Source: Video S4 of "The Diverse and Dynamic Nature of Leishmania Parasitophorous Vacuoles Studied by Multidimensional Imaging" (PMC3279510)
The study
The authors film live macrophages infected with Leishmania amastigotes (the intracellular form) and measure the parasitophorous vacuoles (PVs), the acidic, phagolysosome-like compartments that house the parasites. They compare L. amazonensis, which lives in large PVs, with L. major, which lives in tight-fitting ones.

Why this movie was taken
To follow large L. amazonensis PVs in mouse bone marrow-derived macrophages. The parasites are wild type and carry no fluorescent label. Green is Lysotracker, a dye that accumulates in acidic compartments; the PVs are the large green bodies. Part A is a 3D view of the Lysotracker signal, rebuilt from confocal z-stacks. Part B, which comes later in the file, shows software-made isosurfaces of the PVs, coloured by measured volume from cyan (smaller) to magenta (larger). Filming began after 48 h of infection. The printed clock is acquisition time (d:hh:mm), from 0d19:45 in the first frame of A to 1d08:15 in the last frame of B; it probably restarts for B. Frame interval not stated. Scale bar 10 µm.

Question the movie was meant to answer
How do the number, shape and volume of the PVs in an infected macrophage behave over time?

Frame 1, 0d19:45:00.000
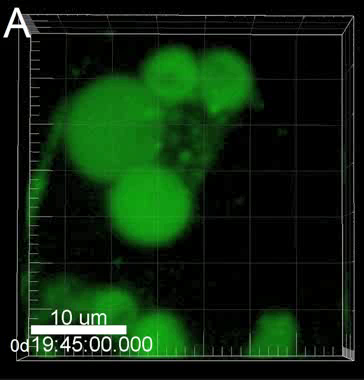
A macrophage infected with *L. amazonensis* has given much of its volume over to parasitophorous vacuoles (PVs). Amastigotes normally live and divide inside these phagolysosome-like compartments, usually attached to the membrane. The host's proton pumps keep the lumen acidic, so it traps Lysotracker. From other work, these PVs keep fusing with lysosomes and phagolysosomes (PMC2562527), which deliver membrane and fluid, and they can also fuse with one another; fission or membrane retrieval would work the other way. The film asks how these processes balance: whether PV number falls as volume rises, and whether shape is stable.

About 68 h into infection, if the clock started at 48 h, what looks like one macrophage holds four acidic PVs, roughly 11, 9, 6 and 6 µm across. Their rounded outlines suggest fluid-filled, distended compartments. They crowd around a dim region dotted with small acidic puncta, probably cytoplasm with lysosomes that could feed PV growth, and perhaps the nucleus. The largest PV is dimmer than the one touching it, possibly from dye dilution or a higher pH, though depth in the stack could contribute. The unlabelled parasites cannot be identified; a faint dark spot in one small PV might be an amastigote excluding dye. Touching outlines do not show fusion. Further acidic bodies at the field's edge probably belong to neighbouring cells.

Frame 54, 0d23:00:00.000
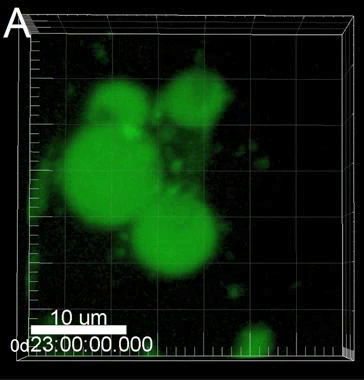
Over 3 h 15 min the macrophage rearranges its four PVs without merging or dividing any of them, so prolonged contact here does not lead to prompt fusion. The two smaller PVs move apart, and one shifts around the edge of the largest. Host cytoskeleton and motors probably reposition them, with cell movement contributing. Whole-field drift alone would not change their spacing.

The largest PV gains almost a fifth in Lysotracker signal, mostly within the first 1.5 h, and now matches its neighbour, while staying about 11 µm across. The other PVs hold steady or dim slightly, so the gain is specific to this PV and its earlier dimness was not a fixed property. More dye uptake or stronger acidification are plausible causes; a change in that PV's depth could contribute. Its neighbour may widen slightly, from about 9 to 9.3 µm, whereas the smaller PVs stay near 6–6.5 µm with no clear growth. One of these has become angular, so its boundary can deform.

Bright puncta gather where the largest PV meets a smaller one. They may be lysosomes docked to deliver membrane and fluid, but no delivery is resolved.

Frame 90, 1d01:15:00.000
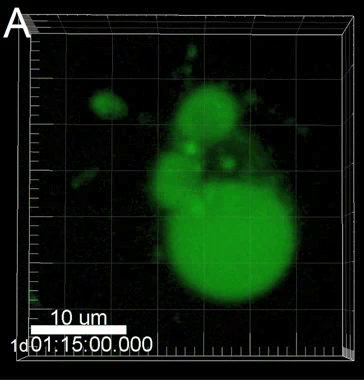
The macrophage's two largest PVs have fused, cutting its PV count from four to three. They are still separate rounded bodies at 0d23:45, but by 1d00:00 they form one lopsided compartment. It rounds up over the next hour or so to about 13 µm across, which argues against simple overlap in depth. Two spheres of roughly 11 and 9 µm would pool into one of about 12.7 µm, so merging accounts for most or all of the enlargement. A sphere that size needs less membrane than the two originals had, so the excess was probably folded or retrieved, or fluid entry took up some of it. The fused lumen stays Lysotracker-rich, with no visible lasting loss of acidity.

After hours of contact, fusion took under 15 minutes, so the slow step is probably making the membranes competent to fuse. The smaller PV marked by bright puncta still abuts the giant one without merging, so puncta there do not predict prompt fusion.

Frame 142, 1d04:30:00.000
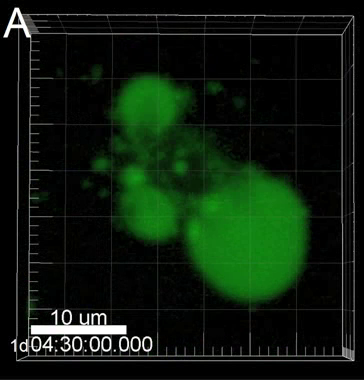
The macrophage keeps its three PVs for the next 3 h 15 min, so the earlier fusion did not start a run of mergers. The small PV beside the giant one separates by about 1d02:45, overlaps it in projection again at 1d03:15, then ends with a clear gap. Their contact was therefore reversible, probably apposition without committed docking. The two small PVs also draw apart, their centres going from roughly 8 to 11 µm, as organelle transport or cell spreading probably opens the puncta-rich cytoplasm between them.

The giant PV stays about 13 µm wide, so its outline shows no further growth after fusion. Its Lysotracker signal falls by about a tenth while the small PVs hold theirs, which suggests a change specific to this PV, perhaps some loss of acidity, dye or depth, rather than general dye fading. It becomes ovoid with flattened sides, as if cytoskeleton or neighbouring organelles press on a compliant membrane.

Bright spots persist on its cytoplasm-facing side, and an acidic vesicle, perhaps enlarged to about 2 µm, now abuts the small PV. These are possible lysosomal donors, though neither PV clearly grows, so any delivery is small or balanced by retrieval.

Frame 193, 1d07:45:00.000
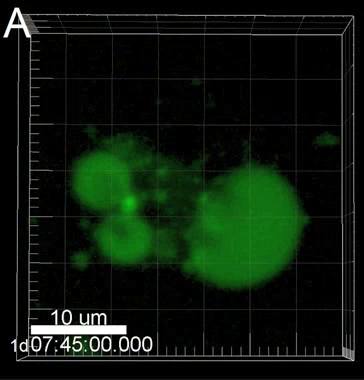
The macrophage moves its three PVs again without fusing or dividing any, nearly 8 h after the only merger, but its giant PV now shrinks in outline. From 04:30 to about 07:00 its mean width falls from roughly 13.3 to 12 µm, judged against its own brightness, so dimming alone does not explain it. A sphere would lose about a quarter of its volume, though a change in depth could alter that. Its Lysotracker signal drops by about another tenth, more than in the small PVs. No daughter PV appears, so fluid efflux with membrane retrieval is probable. After 07:15 it lengthens to about 11 by 13.5 µm.

The two small PVs reverse their separation, their centres closing from about 12 to 6.5 µm, probably through motor transport and changes in cell shape. The lower one presses against the giant PV around 05:30, then parts from it, another reversible contact. A dim acidic band lies between them by 07:00; it could be a tubule or clustered vesicles, and does not show that their lumens connect.

The 2 µm acidic vesicle leaves the lower PV by 05:00, reaches the upper one by 06:30 and ends wedged between both, still distinct and brighter. Dye-poor patches appear in the lower PV and along the giant PV's cytoplasm-facing edge, possibly amastigotes or indenting organelles.

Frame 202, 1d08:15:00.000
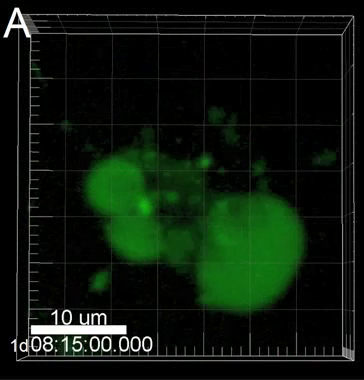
The macrophage brings its two small PVs into close contact in the last 15 minutes, making them the best candidates for a second fusion. Their centres stay about 6.5 µm apart until 1d08:00, then close to just under 6 µm, and by 1d08:15 their outlines join with a waist. This could be early fusion, but tight apposition or overlap in depth would look the same, and earlier contacts here proved reversible. Without later rounding, as the giant PV showed, three PVs remains the safer count about 8 h after the only merger. The bright acidic vesicle stays distinct at their junction.

The giant PV shifts about 2–3 µm relative to the scale box and swings its long axis, while keeping much the same elongated outline of about 11 by 13 µm. Movement of the cell or changing outside forces on a compliant membrane probably explain this, with no clear volume change over this half hour. The lower PV's dye-poor patch vanishes by 1d08:00, as a parasite or indenting organelle moves or the PV turns.

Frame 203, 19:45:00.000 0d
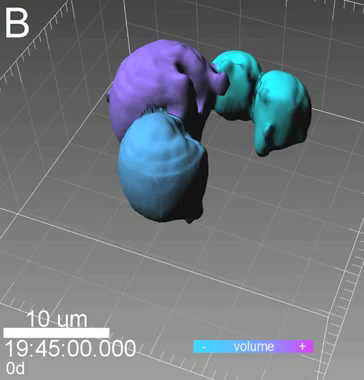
The macrophage is back at the start of the recording, so the return from three PVs to four is a replay, not fission. The same four acidic compartments are now ranked by measured volume. The initially dim PV is the largest, a little above mid-scale, the PV pressed against it comes second, and the two small ones share the low end. This fits the earlier diameters, which for spheres give roughly 700, 380 and 110–130 µm³, and shows that a few PVs hold most of the acidic volume. None has reached the top of the scale, where pooling the two largest should push their fusion product.

The PVs form an arc around an open space, probably the puncta-rich cytoplasm and perhaps the nucleus. The largest PV has pits and lobes on its side facing the small PVs. Dye-excluding amastigotes or indenting organelles could cause these, but thresholding a dim signal could roughen it too. The separate surfaces do not prove separate lumens, because the software draws the boundary at contacts.

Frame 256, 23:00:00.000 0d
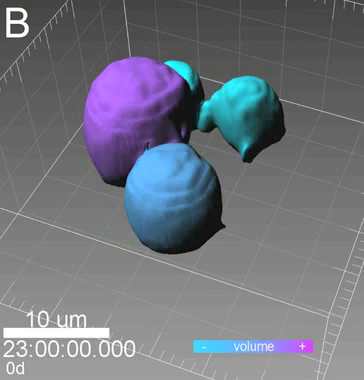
The macrophage enlarges one PV selectively while keeping all four separate. The largest PV climbs the volume scale, mainly between 20:15 and 21:45, then levels off, whereas the second PV and the two small ones hold their ranks. One dip at 21:30 is not biological: the software cuts a strip off the largest PV and gives it to a separate, low-volume surface, and the rank recovers at 21:45. Because its neighbour does not shrink, a large transfer between them is unlikely; lysosomal fusion or fluid entry is more plausible. The rise overlaps the Lysotracker gain seen earlier, which fits delivery of acidic contents, but a brighter signal would also push the thresholded surface outward. The nearly constant diameter in the first view still allows modest growth, since a 10% volume gain widens a sphere by only about 3%.

The largest PV also loses most of its pits and lobes, through filling, movement of parasites or organelles, or better dye coverage. A knob on one small PV, possibly a docked vesicle, is gone by 21:15, with no sign whether it fused or left. The small PVs appear bridged at 22:15 but separate by 23:00 with no clear volume jump, so close contact is likelier than completed fusion.

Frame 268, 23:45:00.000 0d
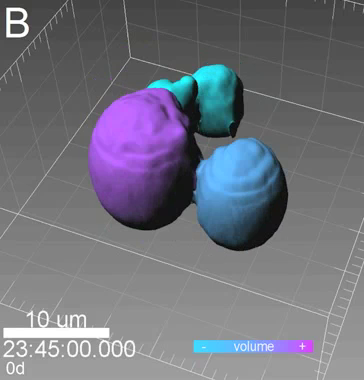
The macrophage turns its whole PV arc as a unit just before the merger dated earlier to between 23:45 and 1d00:00. Each PV moves the same way around the shared central space. The second PV swings about 6 µm, mostly after 23:15, while the largest PV and the two small ones follow the circuit. This looks like the cell or its cytoplasm rotating, probably with cytoskeletal force, rather than PVs being moved one by one.

The two largest PVs keep their volume ranks, so neither marked swelling nor large volume transfer precedes fusion. From 23:30 small protrusions reach across their contact. These could be membrane being drawn together, or only dim signal split by the software. Rotation might shear the contact and help fusion, but timing alone cannot show that.

The small PVs touch at 23:15–23:30 without a volume jump. A lobe appears on one by 23:30 and persists, perhaps a docked acidic vesicle.

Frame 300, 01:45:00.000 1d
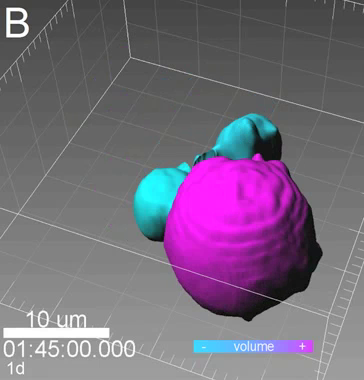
The macrophage fuses its two largest PVs, and the volume ranking supports true pooling: still separate at 23:45, they form a single compartment at the top of the scale by 1d00:00. The small PVs keep their low ranks, so they were not major donors. A saturated scale cannot show whether fluid entry adds more afterwards.

The new PV is first broad and angular, with knobs and small satellites along one flank at 00:00-00:15. It rounds over the next hour while these dwindle to stubs. Spheres of 11 and 9 µm carry about 25% more membrane than a single sphere of their pooled volume, so the projections could be excess membrane in folds or tubules. They could also be docked lysosomes, or bits of uneven signal that the software assigns to the giant PV.

The PVs then shift together, fastest between 01:00 and 01:15, probably by cell movement. One small PV emerges from behind the giant by 01:45. Thin bridging surfaces near the small PVs do not prove that their lumens connect.

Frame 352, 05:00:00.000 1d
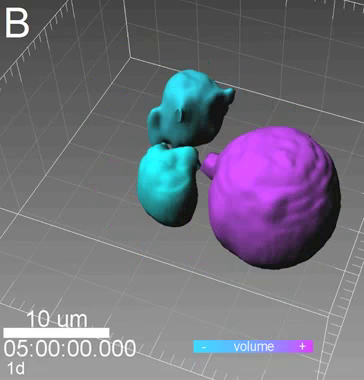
The macrophage's giant PV begins to lose measured volume soon after fusion. It holds the top of the scale until about 02:15, slips off it from 02:30, and declines steadily to about four-fifths of the scale by 05:00. The scale is capped, so an earlier loss could be hidden. The small PVs keep their low ranks and all three PVs persist, so neither fission nor a large transfer explains the loss. Fluid efflux with membrane retrieval through small vesicles is plausible. General dye fading is unlikely because the small PVs keep their brightness, but the giant PV's own dimming would also pull its thresholded surface inward; its outline in the first view narrows only late, from about 13.3 µm at 04:30 to 12.6 µm at 05:00. The PV's pointed corner at 03:15–04:00 rounds off by 05:00, so outside forces on it have probably eased.

The lower small PV appears to grow a large lobe by 04:00. By 05:00 it is compact, and a lobe sits on the upper PV instead. This is probably the roughly 2 µm acidic vesicle, assigned by the software to whichever PV it touches. Other knobs come and go within 15–45 minutes, consistent with transient vesicle contacts rather than stable tubules.

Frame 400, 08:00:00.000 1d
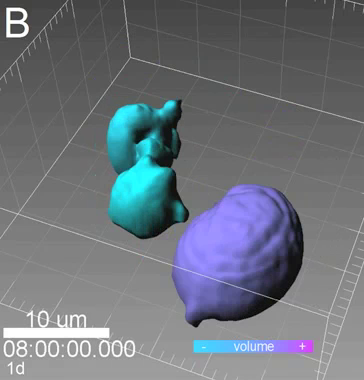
The macrophage's giant PV keeps losing measured volume for 3 h, falling almost continuously from about four-fifths of the scale to its middle, so the loss is sustained rather than flicker. No daughter PV appears and the small PVs stay at the bottom, which argues against fission or a large transfer. Its brightness-adjusted outline in the first view narrows too, from about 12.6 to 12 µm by 07:00, so part of the shrinkage is probably real. Net fluid efflux with membrane retrieval through small vesicles would explain it. The giant PV also dims more than the small ones, so its thresholded surface probably overstates the loss.

The giant PV draws away from the lower small PV by 06:45 and flattens on that side, then elongates and swings back, with a pointed corner by 08:00. A partly deflated PV would have slack membrane and yield more easily to cytoskeletal pulling or squeezing.

The lower PV touches the giant at 05:30 and 06:00 and parts by 06:30. From 06:45 it carries an arm toward the giant PV, and at 07:15 a lobed chain on the giant PV meets it; this matches the dim acidic band seen earlier and does not prove a shared lumen. A lobe, probably the bright vesicle, links the small PVs from about 06:15, without a volume jump. Flat faces there are software divisions, not membranes. The upper PV becomes deeply hollowed, possibly around dye-excluding amastigotes or from patchy signal.

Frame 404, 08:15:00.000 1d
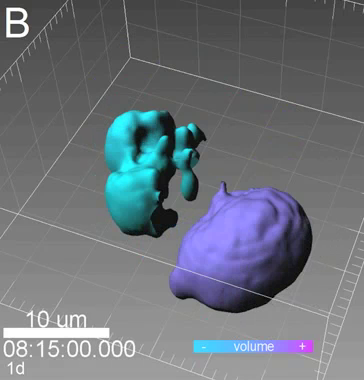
The macrophage presses its two small PVs together along a broad face, replacing the narrow neck seen 15 minutes earlier, but fusion is still unproven. Both keep the lowest volume rank and a seam remains between them, unlike the first merger, where volume rank jumped at once. Because the software can split a shared lumen, early fusion cannot be excluded, but three PVs remains the safer count.

A chain of acidic lobes now extends from the upper PV's side toward the giant one. It is probably clustered lysosomes or short tubules, perhaps including the bright vesicle, though patchy signal could also break up the surface.

The giant PV holds its mid-scale volume while its pointed corner becomes a blunt lobe and a thin spike rises on its side facing the small PVs, as expected if slack membrane is being pulled or squeezed locally. Over the recording, this cell shows one clear fusion, then partial loss of measured volume, with PV shape changing throughout.

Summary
*L. amazonensis* amastigotes live in acidic vacuoles that, from other work, grow by fusing with lysosomes and with each other. At 0d19:45 this macrophage holds four Lysotracker-rich PVs around puncta-rich cytoplasm, with most of the acidic volume in two of them. Between about 20:15 and 21:45 the largest PV gains measured volume as it also brightens, probably through lysosomal delivery or fluid entry. The PV arc turns together before the two largest PVs, in contact throughout, fuse between 23:45 and 1d00:00. The product rounds to about 13 µm over the next hour and stays acidic.

Three PVs then remain for about 8 h. The small ones touch and part without clear growth, and end pressed together by 08:15, fusion unproven. From about 02:30 the giant PV loses measured volume, and from about 04:30 to 07:00 its outline narrows from roughly 13.3 to 12 µm, probably through fluid efflux and membrane retrieval. It dims by about a fifth while the small PVs hardly change, so general dye fading is unlikely, although its own dimming probably exaggerates the measured loss. Cytoskeletal forces probably move and reshape all the PVs. The parasites, being unlabelled, cannot be followed.

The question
The movie answers this partly, for one macrophage. PV number falls once, from four to three. Fusion is clear: the giant PV appears and rounds in A between 0d23:45 and 1d01:15, and in B it jumps to the top of the volume scale by 1d00:00. No fission is seen. Shape changes throughout, from rounded to ovoid, pointed or lobed (1d04:30 in A, 1d08:15 in B). Volume is uneven and reversible: the largest PV rises before fusion, jumps with it, then declines from about 02:30 to mid-scale by 08:00, while the small PVs stay lowest. Volumes are only positions on a saturating scale, depend on dye brightness and on how the software divides touching PVs (a false dip at 21:30), so absolute changes and typical fusion rates remain unanswered.

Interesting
1. Fusion follows hours of contact yet takes under 15 minutes, while small-PV contacts reverse. Phagosomes holding zymosan behave alike, touching *L. amazonensis* PVs for hours before fusing within minutes (described in PMC2998430). A tethering or priming step may be limiting. Confidence: high for timing, low for mechanism. Test: film Rab7 and LAMP1 reporters every minute, and deplete HOPS or SNARE proteins.

2. The giant PV ends slightly below the initial largest PV's volume position, yet still spans about 11 by 13 µm in outline. It may have lost fluid and flattened, or its thresholded surface may have shrunk as it lost dye. Dimming need not mean deflation: in another film of this study (Video S1B) a PV loses about half its signal while widening. Here the brightness-adjusted outline does narrow. Confidence: moderate for some real shrinkage, low for its size. Test: track a LAMP1-labelled membrane and a pH-insensitive fluid tracer, then inhibit PIKfyve, whose lipid product activates channels that release sodium when macropinosomes shrink (PMC9630563).

3. The PV arc turns as a unit by about 40° between 23:15 and 23:45, just before fusion. Rotation could shear contacts and aid fusion, or be coincidence. Confidence: moderate for rotation, very low for causation. Test: label nucleus and microtubules, score many fusions, and perturb actin or dynein.

